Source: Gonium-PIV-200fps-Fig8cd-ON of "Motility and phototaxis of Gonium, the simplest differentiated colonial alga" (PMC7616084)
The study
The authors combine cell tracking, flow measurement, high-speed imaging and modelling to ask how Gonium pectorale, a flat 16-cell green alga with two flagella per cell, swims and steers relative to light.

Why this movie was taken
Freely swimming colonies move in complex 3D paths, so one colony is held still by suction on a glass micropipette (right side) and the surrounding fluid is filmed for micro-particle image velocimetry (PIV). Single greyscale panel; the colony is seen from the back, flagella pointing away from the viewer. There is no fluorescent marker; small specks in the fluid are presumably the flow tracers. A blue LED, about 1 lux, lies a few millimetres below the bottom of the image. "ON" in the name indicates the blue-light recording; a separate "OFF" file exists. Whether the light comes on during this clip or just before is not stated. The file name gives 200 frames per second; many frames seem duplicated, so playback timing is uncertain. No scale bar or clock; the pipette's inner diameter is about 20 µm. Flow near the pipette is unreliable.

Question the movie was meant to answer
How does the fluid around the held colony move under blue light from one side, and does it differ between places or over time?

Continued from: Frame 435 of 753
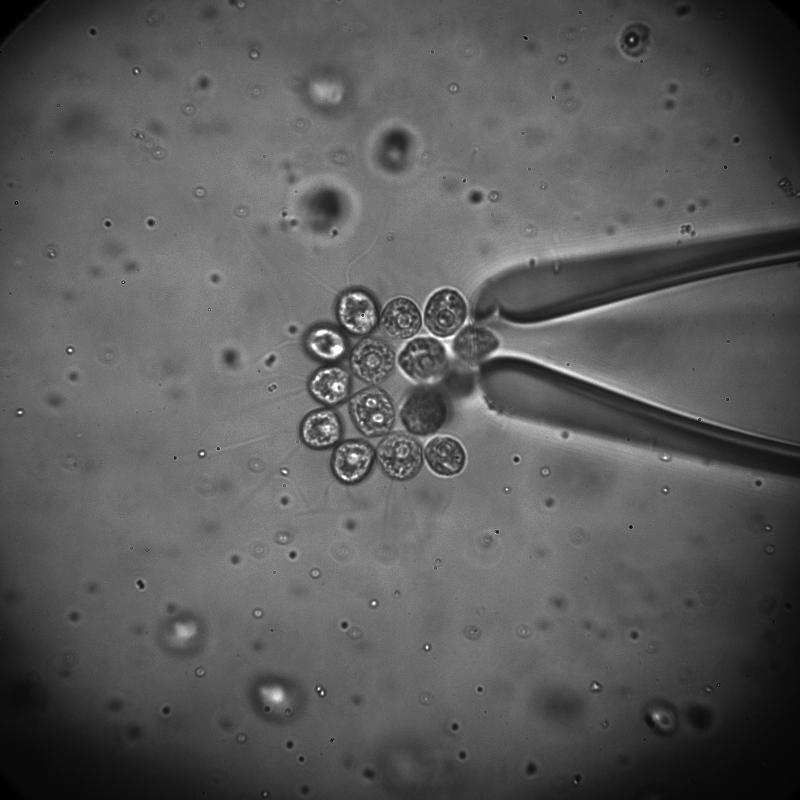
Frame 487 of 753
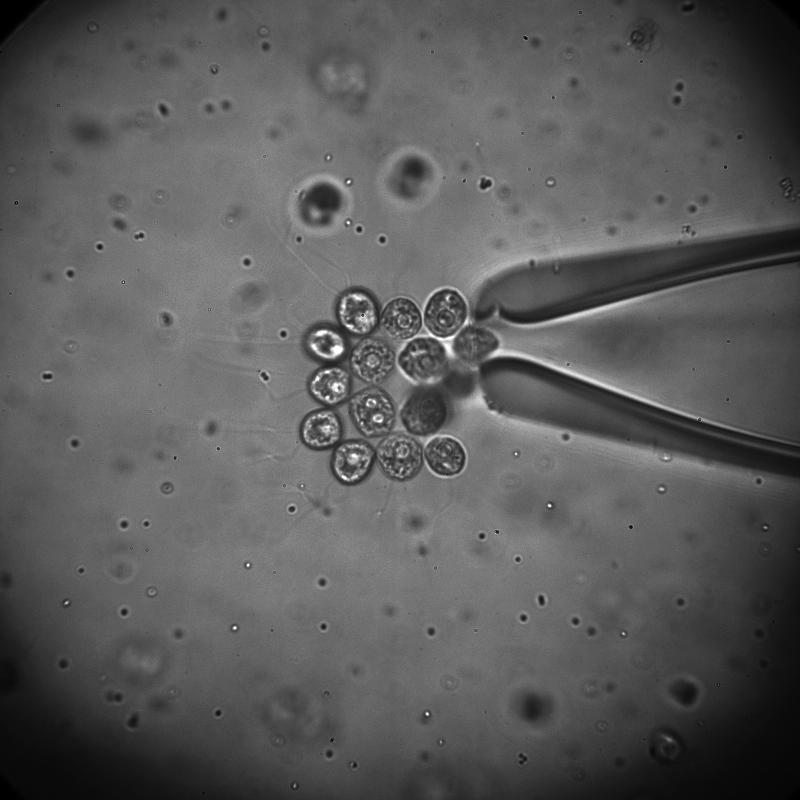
The colony's fluid is now seen moving along the viewing axis on both sides of the plate. Beside the edge opposite the pipette, a clump goes from dark blur to sharp cluster to faint ring as it travels about 1.5 cell diameters toward the far side, and two farther tracers go from dark to bright to ring-like. Loose cells follow the same order: dark ones on both sides gain contrast, while bright ones fade. The plate's own cells stay in focus, so this is not refocusing. Thrust the held colony cannot turn into forward swimming is the likely cause, though sinking or background flow could add to it. This makes tumbling a weaker explanation for the loose cells' earlier changes.

The swirl remains pulsed: the clump pauses and slips outward, then advances nearly three-quarters of a diameter in one step, as the corner cell extends long flagella. Far-side and LED-side cells share the same focus trend, giving no evidence of a light-dependent difference.

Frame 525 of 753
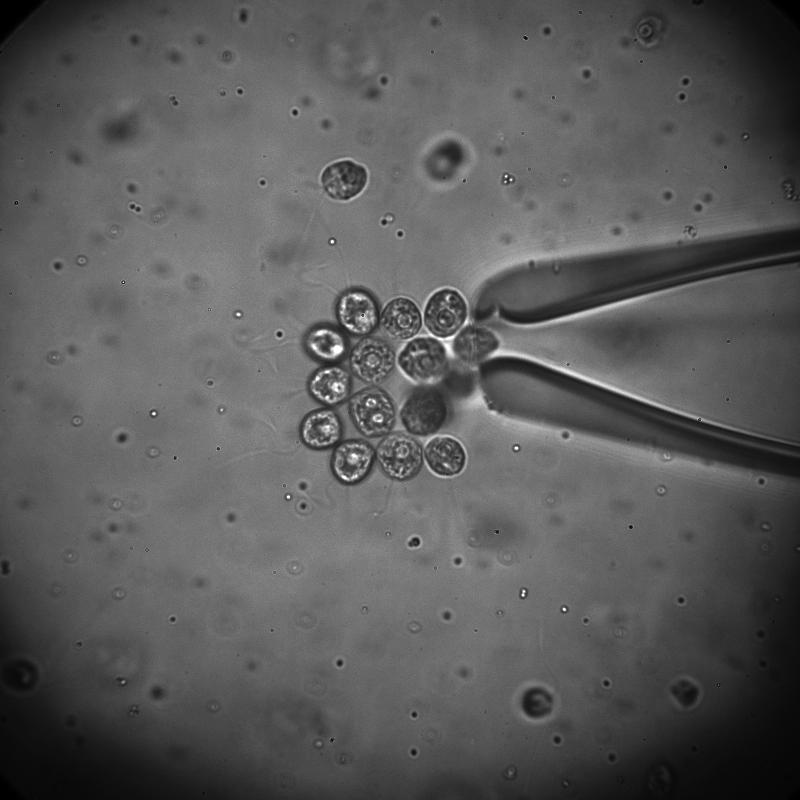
The colony's flow carries both loose cells on the side away from the LED toward the pipette and outward, each by roughly three-quarters to one cell diameter. The nearer cell passes from a dark, haloed blur to a sharp, granular cell while the held plate stays in focus, extending the axial-transport evidence. As it sharpens, it shows two flagella of its own, which change shape from frame to frame and point back toward the plate. It is therefore a live biflagellate and may swim, but it travels away from the side that bears its flagella, the opposite of ordinary Chlamydomonas-like forward swimming, so carriage by flow is the likelier cause.

Both cells step forward, slip back, then accelerate late, which also favours pulses of flow over independent swimming. During the late step the corner cell keeps one flagellum long and nearly straight while its partner folds into a deep bend. The two flagella of one peripheral cell can thus be in different parts of the stroke, so a single straight or bent flagellum does not predict the local flow.

On the LED side, two dark cells also gain internal detail but barely shift in the plane, while a third fades as it moves farther from the plate. They lie well away from the flagella, so their slower drift is expected from distance and shows no light response.

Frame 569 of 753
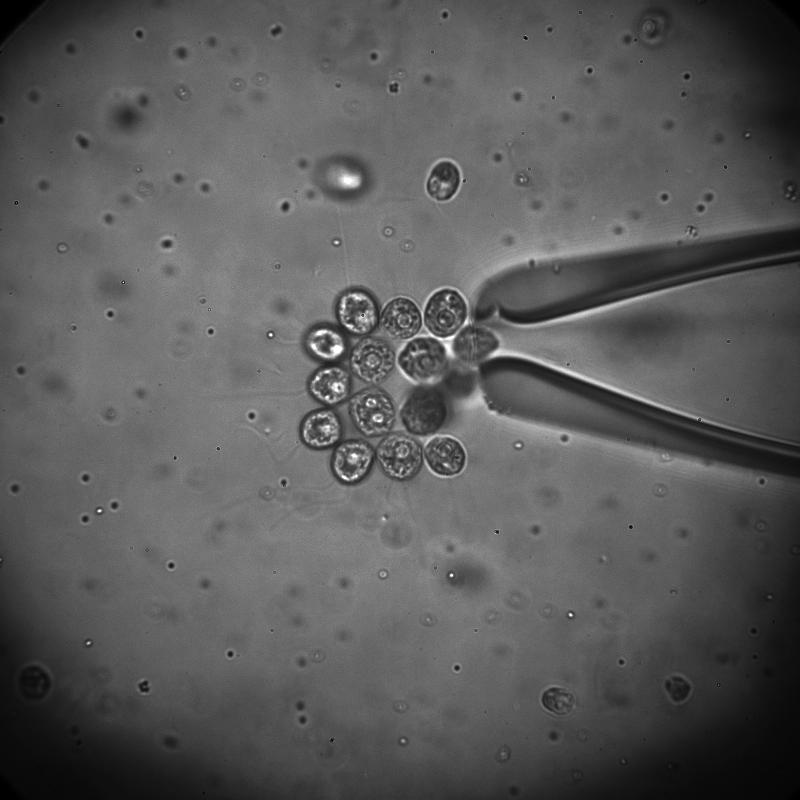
The colony's pumping now moves fluid on the far side mainly through the focal plane, with little net travel around the plate. The loose cell nearer the corner goes from sharp and granular to a blurred bright core while slipping a fraction of a diameter away from the pipette and back, ending almost where it began. Two tracers between it and the plate turn from dark to bright to ring-like and drift only slightly plateward. The small in-plane movement makes this strong evidence for axial transport.

The second loose cell comes into focus while moving half a diameter toward the plate. Nearby tracers drift the same way, so fluid is probably drawn inward here, but this cell shows a flagellum reaching toward the plate and could also be swimming in that direction.

The corner cell still sweeps long flagella through changing angles, so the weaker swirl does not mean beating stopped. On the LED side the swirl has not weakened: tracers there travel around the plate several times faster than on the far side, the largest imbalance so far. It could reflect changed beating, or far-side fluid disturbed by the two loose cells, so it cannot be assigned to light. Distant LED-side cells also gain internal detail, one drifting half a diameter toward the pipette against the swirl, so it may swim.

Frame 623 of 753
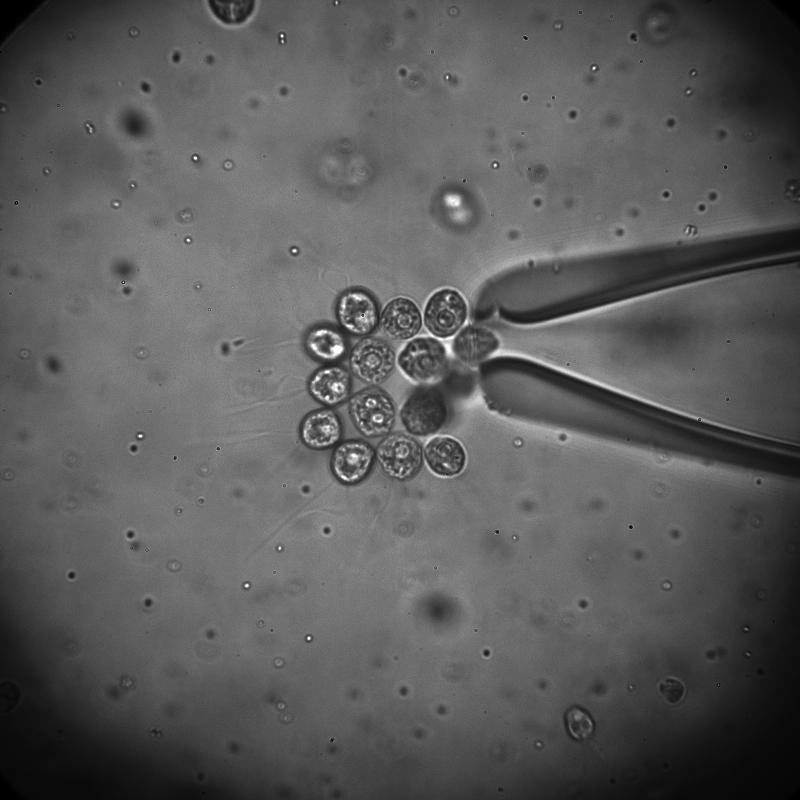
The colony's pumping is probably still moving fluid through the focal plane on the far side, and the two loose cells now show it in sequence. The second cell goes from sharp and granular to a bright blurred core, the change its neighbour made earlier, while the neighbour fades to a faint ghost almost in place. The shared order suggests that both are carried the same way along the viewing axis. The second cell also moves about three-quarters of a diameter, mostly plateward, supporting inward flow there.

The swirl has picked up again: a tracer beyond the corner cell moves outward over one cell diameter, stepping forward, slipping back and jumping again, as it turns from dark blur to bright point. During the slip, one corner flagellum is long and straight, but its partner, right beside the tracer, is hooked and swinging back; the tracer runs forward once that partner straightens. So the recovery stroke nearest the tracer explains the slip, and the two flagella of this cell are again out of step.

On the LED side, a blurred body moves about one diameter away from the pipette and outward. A distant cell turns and moves against the swirl while its neighbour barely shifts, so it probably swims. No light response is evident.

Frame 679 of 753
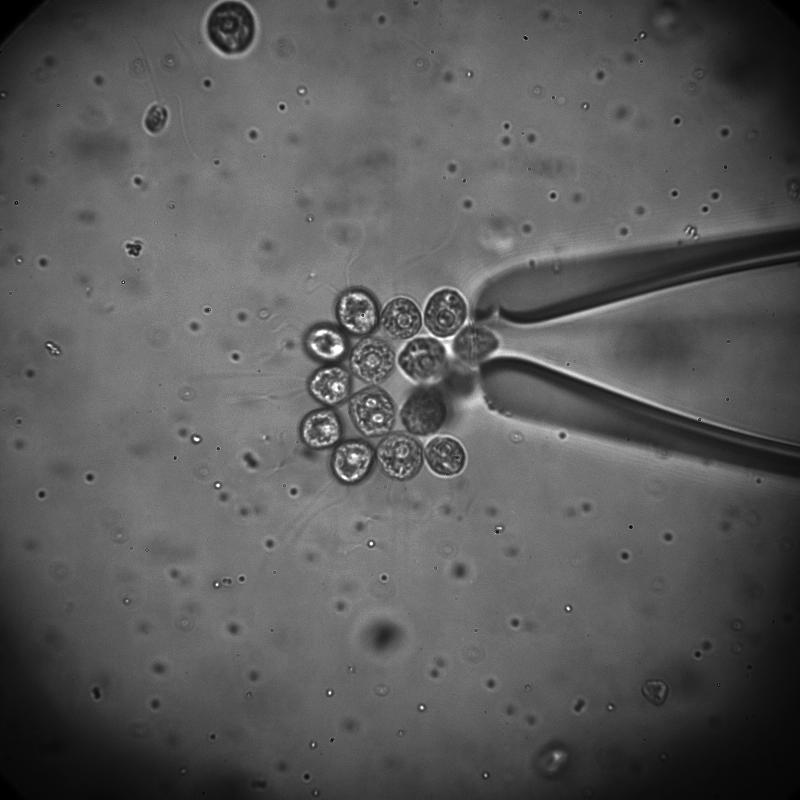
The colony's fluid carries material through the focal plane even where it hardly moves around the plate, now most clearly on the LED side. A row of three tracers there goes from dark blur to sharp to partly bright almost in place, while clumps opposite the pipette and beyond the far-side corner sharpen. Far out on the LED side, a granular cell blurs to a bright core as it drifts about one diameter outward and away from the pipette, the sequence the far-side loose cells showed. Similar changes so far out do not need another source: a held thruster drags fluid the same way at every distance, more weakly farther off. Tracers in this recording do pass through focus about half as fast far out as beside the plate, which fits the colony's thrust better than uniform sinking, though slow sinking could add to it.

The swirl persists: a blurred LED-side body moves about 1.3 diameters away from the pipette, and a far-side cell fades while moving roughly one diameter pipetteward and plateward. Farther out, another body sharpens into an oval cell with two long flagella, so it may swim. LED-facing flagella still change posture, without a distinct light response.

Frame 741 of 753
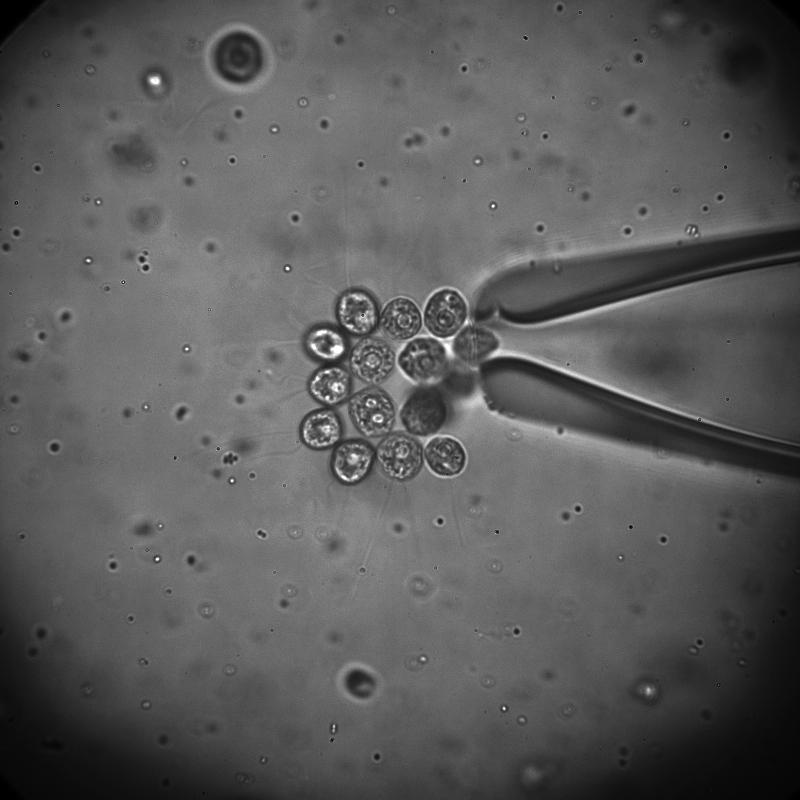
The LED-facing cells are still beating and the swirl beside them persists, while material keeps passing through the focal plane. Cells on that edge extend flagella two to three cell diameters long. Beyond them, the blurred body moves about 1.2 diameters outward and away from the pipette, sharpening into a dark, cell-like body. Opposite the pipette, what looks like a single clump emerges as a dark blur near the flagella, sharpens, then moves away in steps separated by pauses, again consistent with pulsed pumping.

On the far side, the oval flagellated cell moves nearly one diameter outward while its neighbour moves about two-thirds plateward. Opposite paths so close together support swimming by the oval cell, though a depth difference could contribute. Its sharp interior becomes a bright core, as does that of a distant LED-side cell, so sinking or background flow remains possible. Near the clip's end, no light response can be distinguished.

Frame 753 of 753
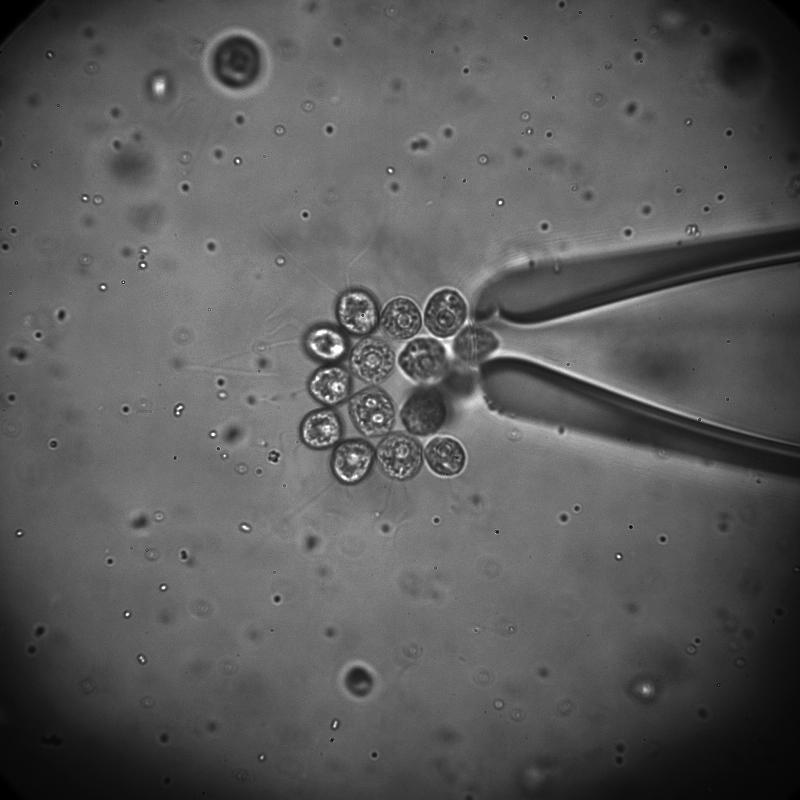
The peripheral cells are still beating, and now they appear to pull material inward close to their flagella. The clump opposite the pipette stops retreating and travels roughly one cell diameter back toward the plate, curving slightly toward the far side and then toward the LED. It changes focus and briefly smears among the flagella, then sharpens. My last note's outward drift was therefore not sustained: a recovery stroke or inward axial flow probably drew it back, though contact with a flagellum is possible.

Tracers farther out keep the clockwise swirl. Those on the far side creep toward the pipette by up to about a quarter diameter, while a particle pair on the LED side moves over a third of a diameter away from it and goes from dark to bright, so flow still crosses the plane. LED-facing flagella pass from long to shorter or bent.

The clip ends with pulsed, three-dimensional pumping on both sides. No step marks a light response, but over the whole recording the swirl ran about one and a half times faster on the LED side than on the far side; whether light caused that remains open.

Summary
Each peripheral *Gonium* cell beats two flagella without any central control. In a free colony, slanted strokes add thrust and spin the plate; from other work, peripheral cells facing the light briefly weaken their thrust and recover, which turns the colony toward it (PMC7616094). Here suction held the plate, and its cells stayed intact and nearly motionless from frame 1 to 753, so their work moved fluid instead. From frame 47, tracers circulated clockwise as viewed: toward the pipette on the side away from the LED, and away from it on the LED side. Tracers and loose cells also passed through focus in one main direction while the plate stayed sharp, showing motion along the viewing axis, probably mostly from blocked thrust. Flow came in pulses: in frames 269–297, tracers slipped back while flagella were bent and ran forward as they swept out straight, one beat in about 28 frames. Swirl on the far side fell to its weakest in frames 525–569 and then recovered, and pumping continued to the end. True times are uncertain because frames seem duplicated.

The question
The movie answers this partly. The held colony drives a pulsed, three-dimensional swirl, fastest about one and a half to two and a half cell diameters beyond the plate's edge and weaker farther out. It does differ between sides. At one and a half to four diameters from the plate, tracers on the LED side moved about 1.5 times as fast as those on the far side: little different up to frame 231, then about twice as fast over the rest of the clip. In the recording of this colony without blue light, the balance leaned slightly the other way (about 0.8). This fits an effect of light, but does not prove one: there is one clip of each kind, light onset is unknown, no step is seen, and loose flagellated cells lingered on the far side and may have disturbed the flow there. A faster LED side is also not what a simple weakening of the lit cells would give. Repeated recordings with timed light, switched between sides, are needed.

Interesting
1. Neighbouring stretches of the edge pulse together, but opposite sides show no reliable common rhythm; coincidences (frames 361–397) are brief. The two flagella of one corner cell can also be out of step (frames 521–529 and 595–607). Coupling through the fluid, which in *Volvox* cells acts only at short range (PMC4113993), would explain local synchrony; confidence is moderate. Tracking every flagellum's phase at full frame rate would test it.

2. Tracers passed from dark to sharp to bright over five times more often than the reverse, on both sides, and about half as fast far out as near the plate. The recording without blue light shows the same. Colony thrust is therefore the likeliest cause, with slow sinking as a possible addition. Filming with an empty pipette or a deflagellated colony, with calibrated focus, would separate these.

3. Some loose cells carry two flagella (frames 499–529 and 679), and one moved opposite to its neighbour (frame 741). They may be detached *Gonium* cells that still swim, or another unicellular alga. Swimming is moderately likely, origin unknown. Tracking them without a colony, then isolating them for sequencing and testing whether they grow into colonies, would help.

